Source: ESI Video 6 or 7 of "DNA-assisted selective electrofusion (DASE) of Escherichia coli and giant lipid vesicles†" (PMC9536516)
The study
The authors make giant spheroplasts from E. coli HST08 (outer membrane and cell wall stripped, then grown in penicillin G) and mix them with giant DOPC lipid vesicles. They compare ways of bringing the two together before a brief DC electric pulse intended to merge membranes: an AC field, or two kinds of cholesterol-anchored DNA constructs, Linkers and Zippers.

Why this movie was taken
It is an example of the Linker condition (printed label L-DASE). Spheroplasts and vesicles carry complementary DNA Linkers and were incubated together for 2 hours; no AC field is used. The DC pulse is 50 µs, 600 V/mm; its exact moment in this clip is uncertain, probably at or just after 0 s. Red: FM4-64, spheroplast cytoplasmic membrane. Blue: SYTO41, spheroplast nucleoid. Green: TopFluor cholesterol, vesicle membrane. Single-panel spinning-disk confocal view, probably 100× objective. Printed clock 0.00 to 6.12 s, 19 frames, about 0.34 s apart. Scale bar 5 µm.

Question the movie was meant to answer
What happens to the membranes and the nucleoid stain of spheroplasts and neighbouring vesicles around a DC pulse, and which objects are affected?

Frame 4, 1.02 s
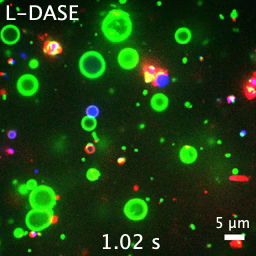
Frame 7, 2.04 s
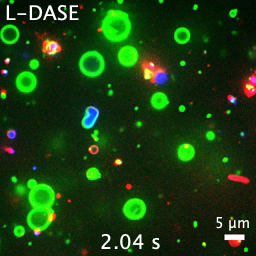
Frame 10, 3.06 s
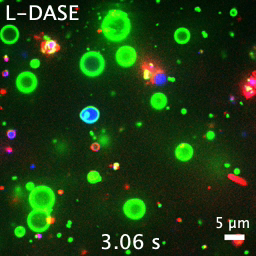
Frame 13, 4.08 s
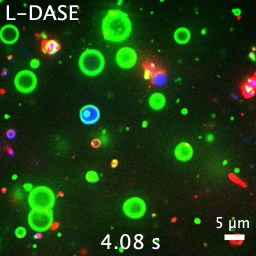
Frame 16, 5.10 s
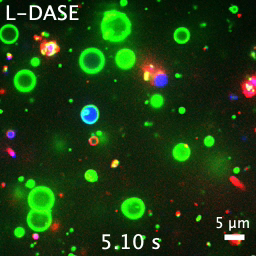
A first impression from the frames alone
The partition opened off-centre, and its unopened side may have become the inclusion. Seen: at 2.04 s the two lobes share one lumen. One flank of the old contact is smooth, while the other carries a notch with a TopFluor-bright fold pointing inward. The fold becomes a patch joined to the rim at 2.38–2.72 s, then a rounded inclusion at 3.06 s and a ring by 3.74–4.08 s, always on that flank. Known: a pore opening at the centre of a contact should leave a roughly symmetric constriction, seen in section as notches on both sides. Inference: the neck opened eccentrically and peeled toward one side, leaving a flap of double membrane that curled up and sealed or stayed hinged. This is more specific than a general inward bud of surplus area, because it predicts where the inclusion forms and that it contains membrane from both partners.

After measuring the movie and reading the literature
One-sided inner fold precedes inclusion after fusion
In one fusion of a bacterial spheroplast with a lipid vesicle, a bright inner fold on one side of the old contact turned within about a second into a small ring-like body in the hybrid, but the movie cannot tell whether it was the unopened part of the partition or simply spare membrane folding inward.

The decisive tests could not be run: there is no z-stack, no millisecond imaging and no unsaturated separate channel. One test that could be run went partly against the finding. In the first fused frame the outer outline dips by about the same amount on both flanks (0.6-0.8 px left, 0.6 px right); only a 3-pixel hull deficit favours the left. So the description of one smooth and one notched flank is not borne out by the outline.

What is firmly seen is inside. A spheroplast and a lipid vesicle, two round bodies with no visible inner body in six of six frames, share one lumen at 2.04 s. A bright TopFluor fold lies on the left flank at the old contact. It becomes a patch on the rim, a rounded body, then a ring with a darker centre; the brightest point is left of the hybrid's centre in 13 of 13 frames, though nearly central in frame 12. Detachment from the rim is not shown.

Was the fold the unopened side of the partition? Its time and place suit that. In Video 11 a green membrane stays on the left while nucleoid stain enters the vesicle on the right, a probable off-centre opening. But that membrane touches a red aggregate and no inclusion follows. Of five events examined closely, two show a one-sided inner fold or partition and one an inclusion traced from it; two were obscured and one complicated by a neighbour.

The rival is ordinary inward folding of spare membrane. Merging two spheres leaves enough area for an inclusion of about 3.7 px radius, against about 2 px seen by eye, and at least three vesicles in Video 6 show inner notches or bodies without visible spheroplast fusion. An obliquely cut ring-shaped neck also remains possible. Red signal on the inclusion exceeds vesicle level in five of six frames and equals it in one, but compression artefacts forbid a conclusion about mixed origin.

Fig. S3 shows this event with its inclusion; the caption does not mention it, nor do the passages found by keyword. The nearest known biology is the intralumenal fragment of fusing yeast vacuoles, where contact membrane is taken inside. What remains new is one possible, unproved example in a spheroplast-vesicle hybrid: about 40% for the flap reading, 38% for spare-membrane folding.

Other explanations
1. Inward fold of surplus membrane, placed at the old neck: about 38%. For: a volume-equal sphere is 7.4-7.5 px and an area-equal sphere 8.3-8.4 px, leaving enough for an inclusion of about 3.7 px radius against about 2 px seen by eye; at least 3 GVs picked by eye in Video 6 show inner notches or bodies with no visible spheroplast fusion. Against: fold is at the contact in the first fused frame; the hybrid's in-plane midline is already 8.0-8.5 px, so spare area may be smaller.
2. Ring-shaped neck cut obliquely or remnant partly out of plane: about 12%. For: one plane, similar outer dips on both flanks. Against: the inner fold is plainly on one side.
3. Pre-existing vesicle carried into plane: about 8%. For: inner bodies drift into focus in an unfused GV of Video 11. Against: clean lumen in 6 of 6 frames and continuity with the rim.
4. Display artefact: about 2%. Against: seen in 13 consecutive frames and in the authors' Fig. S3 still.

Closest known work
Nearest, opened: PMC6299085. In yeast vacuole fusion the contact ('boundary') membrane encircled by a vertex ring is excised and taken inside as an intralumenal fragment. Same: contact membrane ends inside the fusion product. Differs: SNARE-driven and all round the edge; here pulse-driven, DNA-linked, spheroplast with lipid vesicle, fold on one side. Left as new: only one possible example in this hybrid system, with origin unproved.
PMC7349313 (opened): review of vertex and boundary membrane and intralumenal fragments; same differences.
PMC9536516 (source, opened): pictures the event, no account of the inclusion.
PMC10179211 (opened): counts GUV fusion products; no contact-zone inclusion in the passages returned.
PMC12085569 (not opened, abstract): hemifusomes and multivesicular body formation.
Recalled, not found by search and untested: GUV electrofusion with several necks trapping contact-zone vesicles, and cell-electrofusion models with tongues of contact membrane. If as remembered, they make this more ordinary.

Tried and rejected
Outer-outline asymmetry: half-widths dip alike on both flanks; hull deficit of 3 px on the left is too small to rely on. FM4-64 test: inclusion above the GV median in 5 of 6 frames, equal in frame 12, but the channel is spoiled by colour compression. Area budget: permits either route. Video 11 as a full repeat: rejected, bright body predates fusion and no inclusion arises. Video 10 lower-right hybrid: debris hides the contact, and a faint green spot was in its GV before fusion. Video 3: indenting vesicle is a neighbouring GV. Video 6 hybrid: patch on its left rim, but frames 5-6 are out of focus.

